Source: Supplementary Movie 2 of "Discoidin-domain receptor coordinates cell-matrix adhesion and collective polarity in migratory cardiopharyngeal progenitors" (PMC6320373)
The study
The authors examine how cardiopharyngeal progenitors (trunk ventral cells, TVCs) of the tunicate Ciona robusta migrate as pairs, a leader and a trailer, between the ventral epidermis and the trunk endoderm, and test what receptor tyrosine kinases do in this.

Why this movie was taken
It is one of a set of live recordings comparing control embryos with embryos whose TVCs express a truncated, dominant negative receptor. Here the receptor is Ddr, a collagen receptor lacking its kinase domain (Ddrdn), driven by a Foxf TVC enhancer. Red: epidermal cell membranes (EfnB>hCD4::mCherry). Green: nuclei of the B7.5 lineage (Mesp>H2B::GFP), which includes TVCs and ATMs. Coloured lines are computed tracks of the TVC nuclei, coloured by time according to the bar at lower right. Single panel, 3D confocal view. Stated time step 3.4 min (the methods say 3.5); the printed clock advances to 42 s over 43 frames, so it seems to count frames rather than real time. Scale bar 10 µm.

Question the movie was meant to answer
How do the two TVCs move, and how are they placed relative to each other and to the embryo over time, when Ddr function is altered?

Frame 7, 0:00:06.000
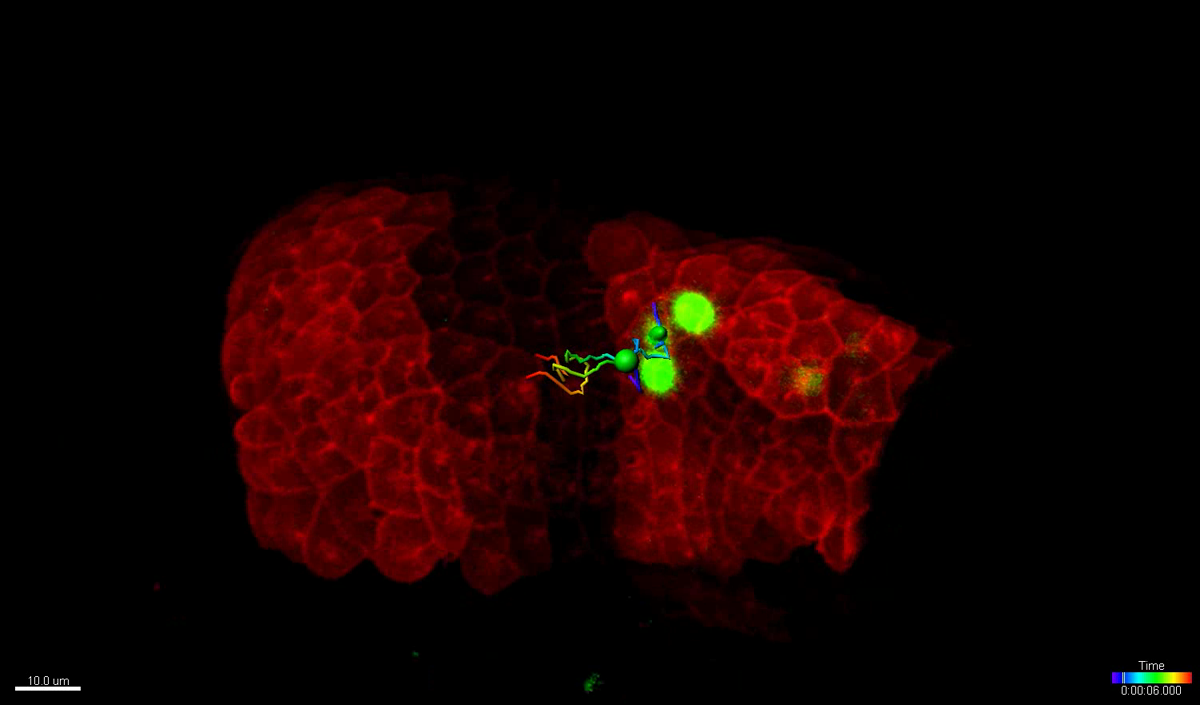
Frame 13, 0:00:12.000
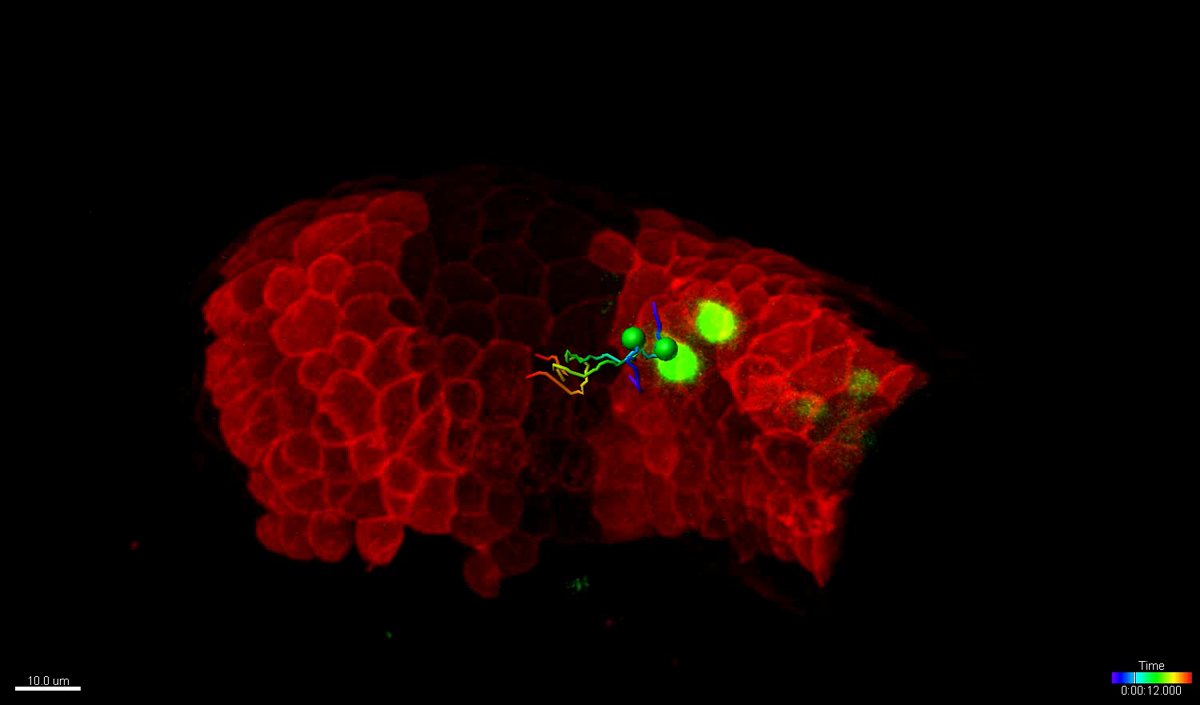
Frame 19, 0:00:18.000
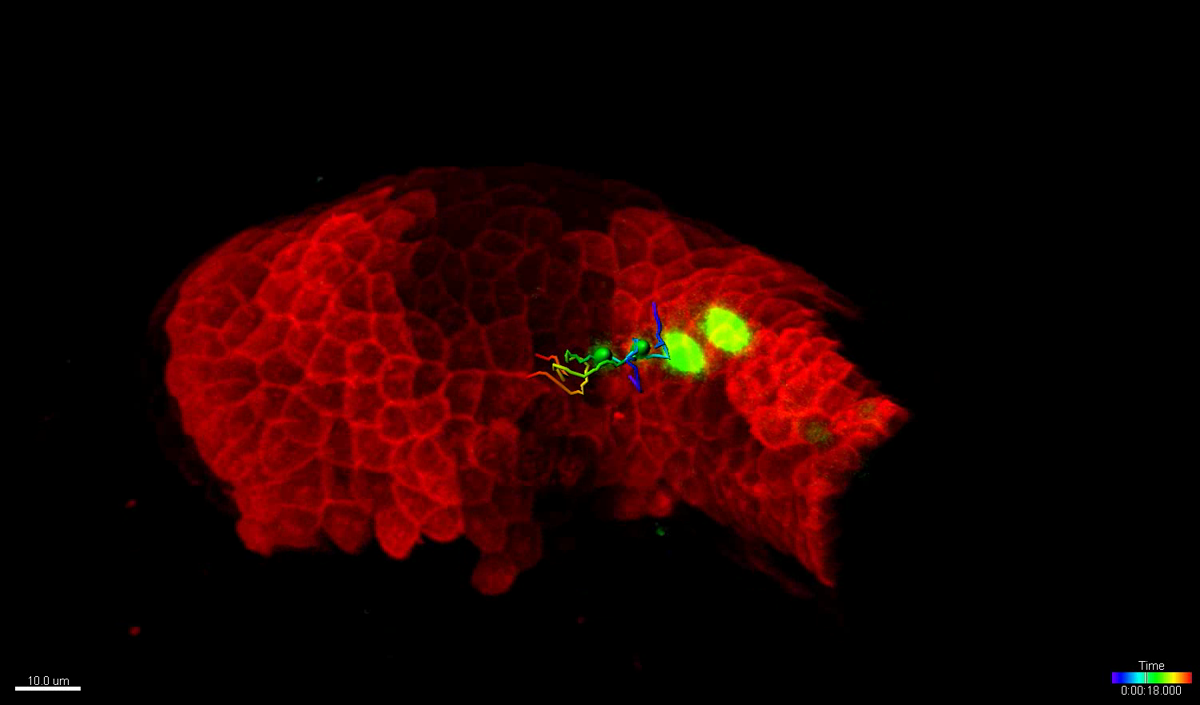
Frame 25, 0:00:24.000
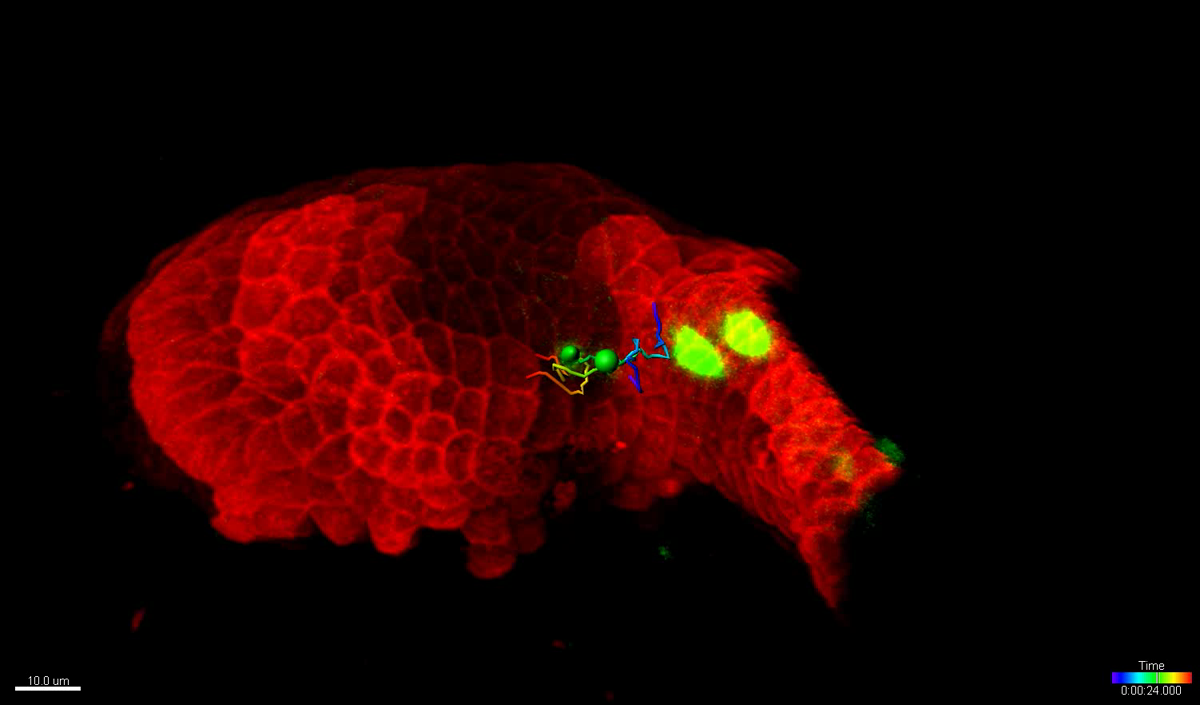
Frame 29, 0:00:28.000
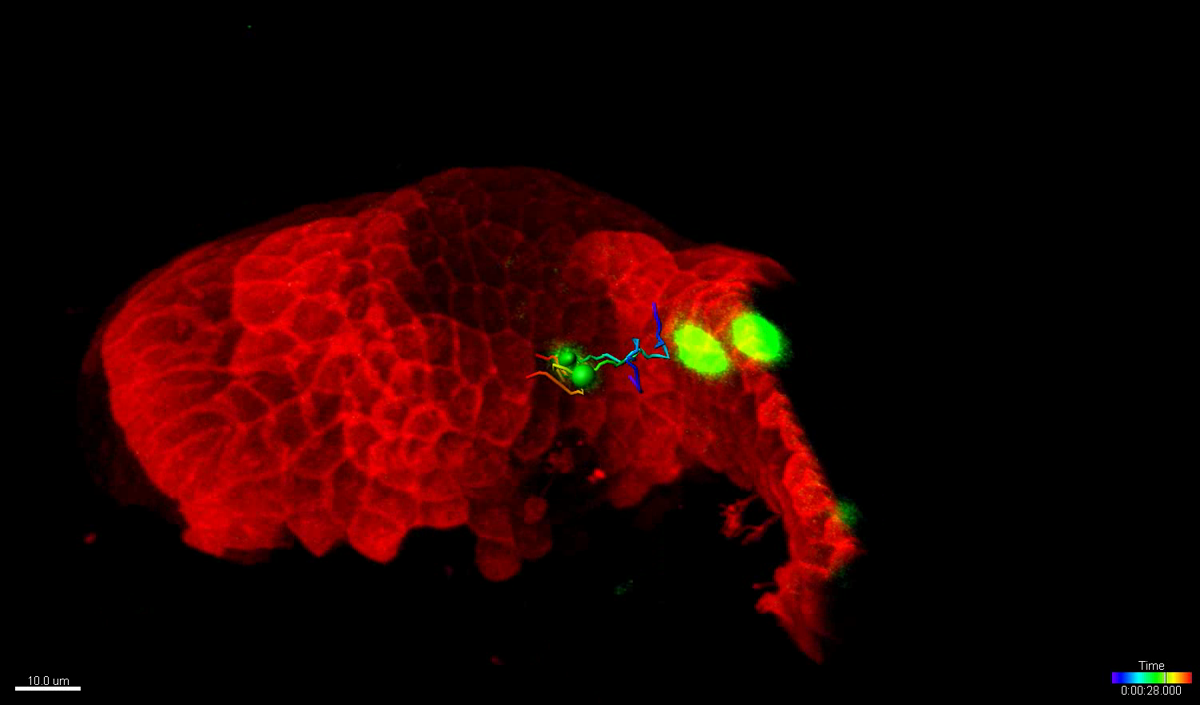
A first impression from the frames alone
The TVC pair may revolve around itself in one direction, close to a full turn, rather than simply trading places. The notes describe the late exchanges as stalling, overtaking and competition for the front. If cell identities follow those notes, the line from the original leader to the original trailer also turns mostly in one sense. The partner starts to one side (frames 1-8), lies behind (frames 10-26, with a small back-and-forth), moves to the opposite side (about frame 30), lies ahead (frames 31-35), and returns to its starting side (frames 40-43). By rough reading this is close to one turn, most of it after frame 25 and while the pair stays within a few microns. The ATM pair turns the same way by much less than a right angle to about a right angle, so body rotation seems to explain only part. Inference: two adherent cells with poorly anchored or unpolarized fronts could circle each other, as adherent pairs do in some confined cultures. In that case Ddrdn would turn a linear leader-trailer pair into a rotating doublet with persistent handedness, which is different from random competition.

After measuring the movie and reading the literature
Weakly attached heart-precursor pair tumbles almost full circle
In one sea-squirt embryo, two migrating heart-precursor cells with a blocked collagen receptor turned about each other by nearly a full circle as seen in projection, mostly in one direction; this is the "tumbling" the authors already describe and mark with curved arrows for the same embryo.

Two tests that the boldest claim needs could not be run: the true 3D angle, because the file is a flat render, and repetition, because only one Ddrdn movie is released. Everything below concerns one pair in one embryo.

Heart-precursor cells of Ciona normally travel as a fixed leader and trailer. Here they express a kinase-less Ddr. I followed both nuclear spheres through 43 frames. In projection, the line from trailer to leader turns clockwise by about 350 degrees, or 317 to 387 with five-pixel position errors.

The turn is uneven. The pair swings about 90 degrees, pauses for 13 frames with no net turn, then turns about 266 degrees in frames 26 to 43, mostly as the trailer passes the leader. The first swing may be ordinary alignment, since the control angle to the midsagittal plane also falls in Fig. 1d (inference, not measured in the control movie). Ten of 42 steps go the other way, one reversal reaches 37 degrees, and the last step is backwards.

The surrounding epidermis turns about 12 degrees overall and 4 in the late phase, by a flow measurement that recovered imposed turns. The tail-muscle pair does turn about 80 degrees the same way, probably through tail remodelling. A tracking swap would halve the turn. Continuity disfavours it, weakly at closest approach, and the authors' own colours agree with mine at three stages. At those approaches the axis may point into depth, so part of the turn may be rolling. In three of three other movies measured (control, Fgfrdn, Egfrdn) the net change is 6 degrees or less, starting from frames 5 to 7. From frame 7 the Ddrdn pair turns 320. Vegfrdn was judged only by eye.

The paper already has this. Fig. 1d and Supplementary Fig. 2b show this embryo with clockwise arrows and the word tumbling. The text cites this movie for tumbling in 15% of seven embryos, which a referee noted is one embryo. Other Ddrdn embryos lose epidermal contact, and the same group later saw tumbling in a simulation with a weakly adhering trailer. Adhesion loss followed by rolling over is the best explanation, but contact is not visible here, so the cause is untested in this movie.

What is left as new is the angle and its phases in one pair. A rotating doublet with fixed handedness remains possible but unsupported: the block-wise test gives only P = 0.03, in a movie shown because it tumbles. Rotating migrating clusters are already known in border cells. The observation is real and is a more exact description of a published phenotype.

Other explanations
1. Self-sustaining rotating doublet with fixed handedness, about 5%. For: 32/42 steps one way. Against: 13-frame pause, uneven speed, reversals up to 37 deg, last step +19, no second turn. The needed tests (handedness in several pairs, left against right; 3D angle) cannot be run.
2. Random competition for the front whose steps happen to add up, about 10-15%, and compatible with the adhesion-loss tumble. For: block null only P = 0.03, in a movie shown by the authors because it tumbles. Against: nearly monotonic late phase.
3. Tracking identity swap, about 5%. For: approaches to 2.5-3 um. Against: continuity, sphere depth, authors' colours at three stages. It would leave about half a turn.
4. Body roll, under 3% for the late phase (epidermis about -4 deg); the ATM pair's own turn of about 80 deg is the evidence for it.
5. Rolling through depth seen as planar turning: likely contributes. Trailer sphere drawn clear of the GFP halo, leader sunk in it; mean Ddrdn frontal angle rises late (Fig. 1d). Untestable here.

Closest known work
Nearest: PMC6320373 (the source, opened in passages): same embryo, same motion, same drawn direction, called tumbling. Left as new: only the projected net angle (about 350 deg) and its three phases, in one pair.
PMC8700272 (eLife 2021, same lab, opened in passages): simulation with low trailer adhesion 'occasionally caused in silico tumbling', the trailer climbing over the leader; cites the in vivo cases. No net turn or handedness in the passages read.
PMC5382290 (Drosophila border cells, opened in passages): running and rotating modes in 3D, slower forward progress while rotating, cells exchanging positions. A larger cluster in another animal, no Ddr.
Abstracts only: PMC8129793 (tumbling border cell cluster after loss of nonstop); PMC4686989 and PMC9943890 (coherent rotation of epithelial groups).
Gline 2015 was not found by search and not opened.

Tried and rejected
- Automatic sphere detection missed many spheres, so positions were read by eye and tested with random position error.
- Body rotation as cause of the late phase: rejected by epidermal flow with a positive control; ATM turn of about 80 deg noted against.
- Identity swap: disfavoured, not excluded.
- Handedness from published stills: Intb1dn compatible with a partial clockwise turn, Sar1dn could be either sense; too few time points.
- Not done: Vegfrdn angle, first 4-6 frames of the other movies, 3D angles, raw GFP tracking independent of the authors' spheres.
- Doublet-rotation search found no relevant in vivo pair.

